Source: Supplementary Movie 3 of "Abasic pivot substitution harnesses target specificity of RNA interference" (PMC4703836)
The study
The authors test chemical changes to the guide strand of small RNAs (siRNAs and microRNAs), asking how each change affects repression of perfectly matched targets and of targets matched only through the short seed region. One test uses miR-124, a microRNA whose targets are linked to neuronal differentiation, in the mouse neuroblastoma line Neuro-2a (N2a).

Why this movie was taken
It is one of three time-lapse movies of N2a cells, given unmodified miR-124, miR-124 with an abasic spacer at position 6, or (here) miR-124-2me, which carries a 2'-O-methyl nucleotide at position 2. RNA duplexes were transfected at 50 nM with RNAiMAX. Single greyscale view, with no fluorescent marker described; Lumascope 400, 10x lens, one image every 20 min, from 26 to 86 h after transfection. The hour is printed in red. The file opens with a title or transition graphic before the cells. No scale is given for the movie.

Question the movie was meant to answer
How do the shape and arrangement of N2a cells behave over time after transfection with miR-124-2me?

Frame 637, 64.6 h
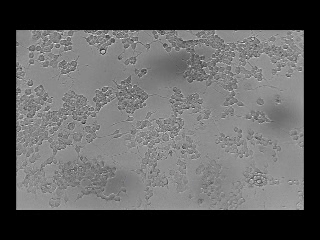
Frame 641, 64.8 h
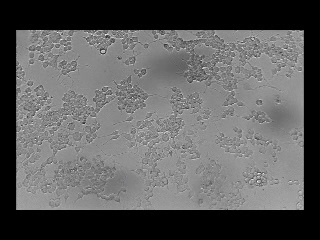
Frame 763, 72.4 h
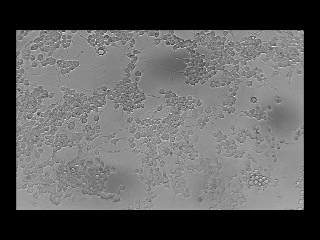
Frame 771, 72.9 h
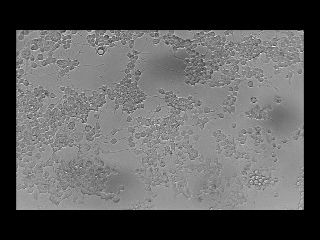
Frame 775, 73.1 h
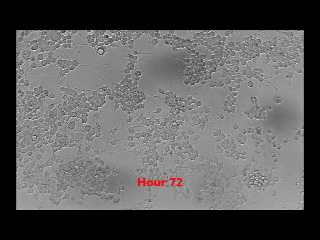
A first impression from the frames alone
Fine processes cross the gap first, and rounded cell bodies later line the same route. Seen: processes extend from the clump toward the left-hand mass at about 62 to 65 h and reach or nearly reach it by about 69 to 72 h. The clump's lower side is then drawn into a point. From about 74.6 h rounded cells sit on this route, and by 86 h several form a loose chain while the clump itself looks less compact. Known: somata can move along neurites, and neurite tension can displace cell bodies. Inference: neurites may act as tracks or tow lines that turn a bare gap into a cell bridge, so some outgrowth may serve migration and island merging. Cells entering from the mass and crossing by chance is the main alternative.

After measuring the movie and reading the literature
Threads cross a gap; a few cells follow
In neuron-like mouse tumour cells, thin threads crossed a gap between two cell groups before two or three cells moved into the same place, but only one of the four thread-crossed gaps followed in this film filled this way, and no test shows that the threads caused it.

The tests that would show cause, cutting strands and labelling membranes, cannot be run here. The one chance test that could be run was inconclusive: 16 of 18 intervals include no effect. What follows is a sequence seen, not a mechanism shown.

N2a cells given miR-124-2me gather into clumps and send out thin processes. In the chosen gap, between a small upper-left clump and the mass below, the order reported is real. The reader's clock includes the title card, so events fall 1-3 h earlier. Processes hang from the clump at 59-63 h and two span the gap at 72-76 h. Cells occupy the route mostly at 80-86 h.

The "chain" is two or three cells. Both tracked cells come from the lower mass, opposite to the clump that sent the first processes. One advances by about one and a half cell widths with a thread to the clump; the other steps out, retreats while the strands are clearest, and returns. The clump's point is transient.

Most strands do not become bridges. Of four strand routes followed here for 12 h or more, one gained rounded bodies; three did not, although one had a flat cell beside it at the end. Another stretch of the mass edge advanced nearly as far by flat cells.

Movie 1, unmodified miR-124, repeats the behaviour in a minority. Of nine conspicuous strands at 62 h, two later carried incoming bodies, in two an end cell shifted inward along the strand, four stayed bare while visible and one was unclear. This count was by eye. Movie 2, the abasic form, has no comparable bridges and fills without them.

The best account is ordinary soma movement associated with processes in differentiating, motile cells, at about even odds; chance filling of the edge is close behind. Whether a strand is a track, a tow line or the moving cell's own process is untested. The claim covers these two films only.

The paper reports neurite outgrowth and neurosphere-like structures. Fig. 6f and Supplementary Fig. 11b show the end state, with bodies strung on processes at 72 h, but no sequence. The nearest known work is PMC3222678: linked neuron groups whose somata then move, attributed to bundle tension. What is left as new is the cell line and single cells entering a bridged gap: a modest case of a known kind.

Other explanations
1) Chance filling by growth and spreading of the mass edge (about 38%). For: 1 focal gap only; 3 of 4 strands here stay without a chain; the empty area falls from about 0.58 to 0.36 here and from 0.39 to 0.04 in Movie 2 without visible bridges; 14 px of edge advance at x85-100 by flat cells; inconclusive enrichment test. Against: columns just to the right of the strands move only about 5 px; B is thread-linked; the Movie 1 cells follow strands closely.
2) The entering cells own the strands, so each soma moves into its own process (about 11%; not separable from the best explanation without a label). For: process and leaving soma are continuous in Movie 1 at 58-64 h; B's thread could be its own. Against: the first focal processes grow from the clump, opposite to the entering cells.
3) Drift, splice or compression artefact (below 1%): drift below 0.7 px; strands and cells persist over many independent images.

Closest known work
Nearest: PMC3222678 (opened): rat neurons; neurite bundles form between groups, somata and clusters then move and merge, attributed to bundle tension. Same: links, then soma movement, with a tow-line model. Differs: primary neurons on patterned substrate over days. Left as new: only the cell line (N2a given miR-124 or miR-124-2me) and single cells entering a bridged gap.
PMC6243072 (opened): neurophilic migration along trigeminal axons in the embryo, with axon disruption as a causal test that is missing here.
PMC4379946 (opened): neurospheroids linked in microchannels; satellite spheroids form from host spheroids.
PMC6783273 (opened): cortical migration, clustering and dendrite bundles; long-term networks and a model.
PMC3544851 (opened): neurons leave DRG explants and join the axon network.
PMC4245908 (abstract only): axophilic migration of GnRH neurons.
No N2a or miR-124 paper describing process-first, soma-later bridging was found in searches 17, 23, 24 and 38.

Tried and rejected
Enrichment test, all results: 9 windows x 2 thresholds = 18 runs, overlapping and not independent; ratios 0.66-1.94; 15 of 18 above 1 and 3 of 18 below 1 (0.66, 0.66, 0.95; where best_explanation says 4 of 18 the correct number is 3); 16 of 18 intervals include 1. The ridge map took in halo edges and missed obvious strands, and was not validated on a known positive, so it is weak in both directions. First ridge test: threshold too high, almost no ridges, uninformative. Occupancy masks: count the thick y96 cable as a body (up to 1.0 where none is seen). B's track before 80 h: rejected. The strand counts are by eye, unblinded, of conspicuous strands only. Movie 2 differs in density, so its gap filling is a loose comparison. Not possible on these files: cutting strands, membrane or nuclear label. Searches 17, 23, 37, 38: no direct match.

